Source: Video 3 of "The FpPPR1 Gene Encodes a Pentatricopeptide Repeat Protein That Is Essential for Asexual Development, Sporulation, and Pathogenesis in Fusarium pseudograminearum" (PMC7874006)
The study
The authors delete FpPPR1, which encodes a pentatricopeptide repeat protein, from strain WZ-8A, put it back as a GFP fusion, and examine growth, sporulation, infection, gene expression and where the protein is found.

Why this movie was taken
The caption attached to the file describes unstained infection images and does not fit the frames. The colours and scale bar match the paper's localization experiment, so this identification is inferred. In that experiment, the complemented strain cFpppr1 (the deletion mutant carrying FpPpr1-GFP under its native promoter) is stained with MitoTracker Red CMXRos and imaged on a Nikon inverted fluorescence microscope. Green is FpPpr1-GFP, red is MitoTracker (mitochondria), and yellow is where green and red coincide. Both spores and hyphae were imaged; which is shown here is not stated. Single merged panel, 10 frames. Frame interval is not given, and whether the frames are a time series or focal planes is not stated. Scale bar 5 µm.

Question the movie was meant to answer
Where is the FpPpr1-GFP signal in the cell, relative to the MitoTracker signal?

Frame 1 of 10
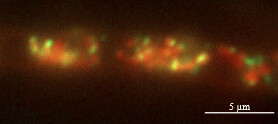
The fungal cell here contains mitochondria with an active membrane potential, since MitoTracker Red CMXRos builds up in polarized mitochondria. It marks clustered bodies and short tubules in three groups, two of them about 5–7 µm long and the third cut off by the edge of the view. Dim, diffuse MitoTracker signal continues through the gaps as a band about 3 µm wide with nearly parallel sides, probably the outline of a single cell or filament. The gaps may be septa, or stretches filled by vacuoles or nuclei, and nothing here settles whether this is a macroconidium or a hypha.

In yeast, the typical pentatricopeptide repeat proteins all act in mitochondrial gene expression, supporting the stability or translation of organelle transcripts (PMC7430664), and so respiration. The experiment asks whether FpPpr1, expressed from its native promoter as a GFP fusion, resides there too.

FpPpr1-GFP is concentrated in puncta rather than spread evenly through the cytoplasm. In the middle group, two strong foci coincide with MitoTracker at either end of a curved mitochondrial tubule, while the stretch between carries mostly MitoTracker. That could reflect local enrichment, perhaps at RNA-rich sites. Other puncta, clearest in the rightmost group, sit beside mitochondria with little MitoTracker. They may be weakly polarized mitochondria, another compartment or autofluorescent bodies, or organelles that moved if the channels were captured in sequence. The overlap is therefore partial, and one merged frame cannot prove import.

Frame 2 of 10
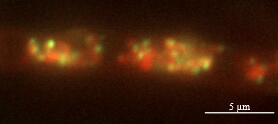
The mitochondria appear to be rearranging within the cell, with FpPpr1-GFP still lying on or beside them. In the left group the bright GFP focus and its neighbours stay within about 0.4 µm of their places and just as sharp. In the middle group the curved tubule still runs along the lower side and keeps a bright focus at its right end, now about 0.6 µm away, while the focus at its other end has dimmed and several fainter mixed foci have appeared around it. A simple focus step should blur the left group too, so organelle movement seems likelier, though a focal series remains possible.

Between the middle and right groups, a short MitoTracker strand with a GFP spot at its end adjoins the middle group. It may be part of the longer strand previously on the right, where the spot lay along its length, shifted by about 0.8 µm. If so, organelles pass through that gap and it need not mark a septum; the left gap persists.

The right group loses its strongest GFP patch, perhaps through movement out of focus. Where foci stay beside mitochondria, an association is supported, but a MitoTracker-rich, GFP-poor body in the middle keeps the overlap partial.

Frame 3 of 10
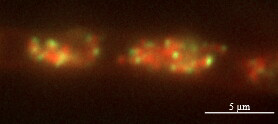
The mitochondria in the middle group have regrouped while most FpPpr1-GFP foci kept their places. The compact MitoTracker-rich, GFP-poor body seen earlier has spread out, and mitochondrial signal now bridges the two clusters that flanked it. This probably reflects mitochondria sliding or changing shape, though fusion cannot be resolved here.

Within this group, a weak mixed spot has become a bright FpPpr1-GFP focus at almost the same position, and the focus at the right end of the curved tubule has brightened too. Individual organelles moving into focus are likelier than new synthesis or import, especially as the bright left-hand focus dims by more than a third. That focus hardly widens, so a large focus step for the whole cell is unlikely, though a small one could contribute.

The GFP spot at the end of the MitoTracker strand stays beside the middle group, and the gap on the left persists. Foci recurring along mitochondria strengthen the association, but several still sit at mitochondrial edges with little MitoTracker, so FpPpr1-GFP and MitoTracker do not fill the same area evenly.

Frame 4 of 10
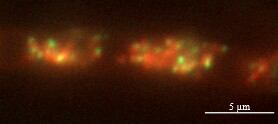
The organelles in the middle group are probably moving within the cytoplasm. The brightest FpPpr1-GFP focus there lies about 0.5 µm from its previous position and stays equally sharp, while the focus on the upper side of the left group hardly shifts. If it is the same focus, a focal step alone would not explain this, so sideways movement probably took part. Motor-driven transport, jostling by neighbours or diffusion could all do it.

The focus now sits at the edge of a mitochondrion rather than over it: MitoTracker beneath it is about one-sixth weaker, and the mitochondria to its left form a broad, GFP-poor mass. The overlap has therefore lessened rather than vanished. A moving organelle could appear separated if the channels were captured in turn, but FpPpr1-GFP may also sit in a body outside polarized mitochondria. In the left group, by contrast, a diffuse mixed patch has sharpened into a compact focus where both signals coincide. Together these support a partial association: some FpPpr1-GFP overlaps mitochondria, and some lies beside them.

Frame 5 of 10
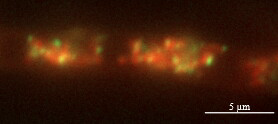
The organelles keep moving individually within the cytoplasm. In the left group, the FpPpr1-GFP focus that had hardly shifted now lies about 0.4 µm nearer the middle group, while the spot at the end of the MitoTracker strand stays put. Drift of the whole cell would move both, so local transport or jostling fits better, though some changes in depth probably add to it.

The bright GFP-rich focus in the middle group is gone. A dimmer spot carrying both signals lies about 0.4 µm to its left, against the MitoTracker-rich mass. If it is the same body, its separation from mitochondria was brief, which weakens my suggestion of a separate compartment; a different organelle coming into view is also possible. General bleaching cannot explain the dimming, because the focus at the right end of the curved tubule keeps its full GFP signal. MitoTracker under that focus is slightly weaker and lies mainly along one side, so FpPpr1-GFP remains only partly overlapping, and slight motion between channel captures could produce such an offset.

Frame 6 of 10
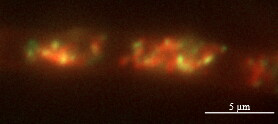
FpPpr1-GFP and MitoTracker have come together at several sites, so some of the earlier separation was probably brief. In the left group, the GFP focus that stood clear of the mitochondria now lies about 0.2 µm closer and carries both signals. In the middle group, the right-hand focus has lengthened along a curved mitochondrial tubule and lost its GFP-only edge. Organelle motion between channel captures, or mitochondria sliding into the same line of sight, could explain both; new import is not needed. This further weakens my idea of a separate compartment for these two foci.

The middle group's mitochondria now resolve as bent tubules, with a brighter GFP-rich focus at the other end of the curved one. That restores the paired foci of the first frame. A curved tubule with a GFP focus at its right end has kept this place in every frame so far, so it is probably the same tubule. The left group's outer end has instead become a broad GFP patch with little MitoTracker, perhaps out of focus, so the overlap remains partial.

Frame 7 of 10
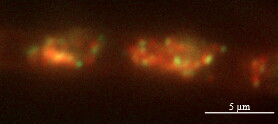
The mitochondria have been repacked in both larger groups, and FpPpr1-GFP stays in discrete foci at their edges. In the middle group, the left-hand focus lies about 0.4 µm further right while the bright focus at the curved tubule lies about 0.2 µm further left, and the spot at the strand's end is fixed. Such opposed shifts rule out drift of the whole cell and fit individual organelle movement, although the oblique tubule blurring into a broader mass may reflect a change in depth. A small MitoTracker body that had sat at the middle group's left end in every frame has gone, leaving the left gap wider; it probably joined the group or left the focal plane.

In the left group, mitochondria now form one compact, bright body carrying some of both signals. A sharp, GFP-rich focus with little MitoTracker has appeared at its inner end; it probably moved there or came into focus, since synthesis and import need not be invoked. Its sharpness makes blur a poor explanation for the separation, so I dismissed a non-mitochondrial or weakly polarized pool too readily last time, though motion between channel captures could still offset it.

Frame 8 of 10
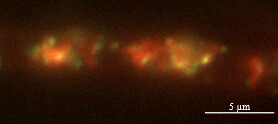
The mitochondria in the middle group have drawn apart into two clusters, leaving a stretch about 1 µm wide with weaker MitoTracker, much as in the second frame before the clusters were bridged. They probably slid along or out of the focal plane, since no break in an individual tubule can be resolved. The bright FpPpr1-GFP focus at the curved tubule's left end has given way to mixed signal on the adjacent mitochondria, a new mixed focus lies on the left-hand cluster, and the right-hand focus still carries both signals strongly. In the right group, a two-lobed mitochondrion gives way to a continuous curved tubule with a GFP spot beside its bend.

The left group's GFP-rich focus stays within about 0.1 µm of its place, dimmer but still with little MitoTracker. I leaned too much on motion between channel captures: it poorly explains a focus that keeps its place, so a weakly polarized or non-mitochondrial pool, or autofluorescence, becomes likelier for this one. The stationary spot at the strand's end is different. It sits on the strand's tip, where MitoTracker is weaker than along the strand but present, so it fits FpPpr1-GFP at a mitochondrial tip.

A faint mixed body now lies in the left gap, so at least part of that gap is open cytoplasm; a septum could still lie to either side.

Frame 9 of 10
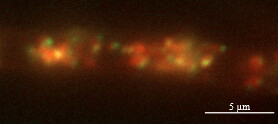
The mitochondrion in the right group, a continuous curved tubule a frame ago, now shows as two rounded MitoTracker bodies about 1.4 µm apart. Fission is possible, but a tubule whose middle bends out of focus would look the same. It also looked two-lobed two frames ago and then continuous again, so bending or sliding seems likelier than a completed division. Mitochondria in the left part of the middle group likewise resolve into two compact bodies, with FpPpr1-GFP at the edge of the lower one.

In the left gap, the faint mixed body is now a sharper GFP-rich spot with MitoTracker along one side, and another mixed spot lies between it and the middle group. Organelles therefore occupy more of this gap, further weakening the case for a septum, though one could still lie between them.

The left group's GFP-rich inner focus has nearly faded while another on its upper side has brightened, so focus or movement is likelier than general bleaching. I gave that inner focus too much weight as a stationary pool. The spot at the strand's end still sits on the strand's MitoTracker tip, which favours a mitochondrial position for it. FpPpr1-GFP overlap is still partial.

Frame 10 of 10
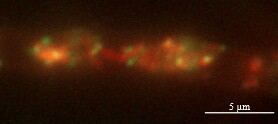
A mitochondrion now spans the left gap: a MitoTracker-rich, GFP-poor strand about 2 µm long runs from the mixed spot at the left group's inner edge to the middle group, passing beside the former place of the small GFP-rich spot. It probably slid in or came into focus, since growth cannot be shown here. A complete septum there is unlikely, though ascomycete septa have a central pore that lets cytoplasm mix between compartments (PMC5519613), so spore or hypha remains open.

The two compact mitochondrial bodies beside it have given way to an oblique band that appears continuous with the strand, over 3 µm in all, flanked by two elongated FpPpr1-GFP bodies. Fast sliding between channel captures could separate the signals here, or the protein may be unevenly distributed among mitochondria. The GFP spot at the other strand's end has dimmed, as has MitoTracker beneath it, but both stay in place, so it most simply marks that mitochondrion's tip.

Across the movie, FpPpr1-GFP recurs on or beside polarized mitochondria. That supports mitochondrial association with partial overlap, but neither import nor a single location is proven.

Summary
Polarized mitochondria take up MitoTracker, and yeast pentatricopeptide repeat proteins act in mitochondrial gene expression (PMC7430664). Here FpPpr1-GFP recurs as discrete foci on or beside a changing mitochondrial population. The frame interval is unknown, so only frame numbers can be given. Lasting foci keep a width of about 0.4–0.5 µm while both signals fade overall, GFP by about a fifth and MitoTracker by about a tenth, so a time series is much likelier than a focal series.

In frame 1, two foci overlap mitochondria at either end of a curved tubule; the right-end focus persists in all ten frames, while the left end dims and recovers by frame 6. Across frames 2–5, the middle group's mitochondria regroup and foci shift separately by about 0.4–0.5 µm, which suggests individual organelle movement plus some changes in depth. In frame 6, both signals meet at several sites. In frames 7–8, the mitochondria repack, a small body leaves the left gap and the middle group separates into two clusters. In frames 7–9, a right-hand mitochondrion looks two-lobed, then continuous, then like two bodies, so bending or sliding is likelier than fission. By frame 10, a mitochondrial strand spans the left gap, making a complete septum there unlikely. MitoTracker persists throughout, so at least part of the population stays stained, but respiration was not measured.

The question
The movie answers partly. FpPpr1-GFP is punctate, and nearly nine in ten detectable foci within the organelle groups lie on local MitoTracker peaks, which cover under half of the same area. This supports mitochondrial association beyond crowding.

The overlap is incomplete. GFP-rich foci with little MitoTracker appear in frames 1, 5, 7 and 10, and one lies at a mitochondrial edge in frame 4. Some mitochondria carry little GFP, notably the strand in frame 10. Organelle movement between channel captures, depth blur, weakly polarized mitochondria, autofluorescence or a second pool could explain this; the fixed offset between channels, about 0.1 µm, is too small. In another recording filed with this paper, probably the same experiment, a neighbouring cell with little MitoTracker shows thin tubules in the GFP channel. Weak staining of some mitochondria is therefore a plausible reason for GFP alone. A merged widefield view cannot prove import or place the protein in the matrix.

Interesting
1. FpPpr1-GFP often sits at mitochondrial ends or edges, most lastingly at the right end of the curved tubule (frames 1–10). It may concentrate at RNA- or nucleoid-rich sites; in budding yeast, division places nucleoids in the new mitochondrial tips (PMC3654481). Confidence is low to moderate, because blur or motion between captures could mimic this. Simultaneous two-colour super-resolution imaging with DNA and mitochondrial RNA labels would test it.

2. The spot at the strand's end seems to move about 0.8 µm with its strand between frames 1 and 2, then stays within about 0.2 µm while neighbouring organelles move (frames 2–10). It sits on the strand's weakly stained tip, so it may be the end of a mitochondrion held in place, perhaps at the cortex; an autofluorescent body is less likely but not excluded. Its stability is clear; its identity is not. An untagged control, a second matrix marker and cytoskeletal inhibitors would separate these possibilities.

3. A rounded, mitochondria-poor area persists in the left group, with faint haze along its upper side (frames 1, 3, 6 and 10). It may be a vacuole or nucleus that confines mitochondria to the surrounding cytoplasm; the haze may only be out-of-focus light. Confidence is low. Nuclear and vacuolar dyes, with confocal stacks and untagged cells, would identify it.

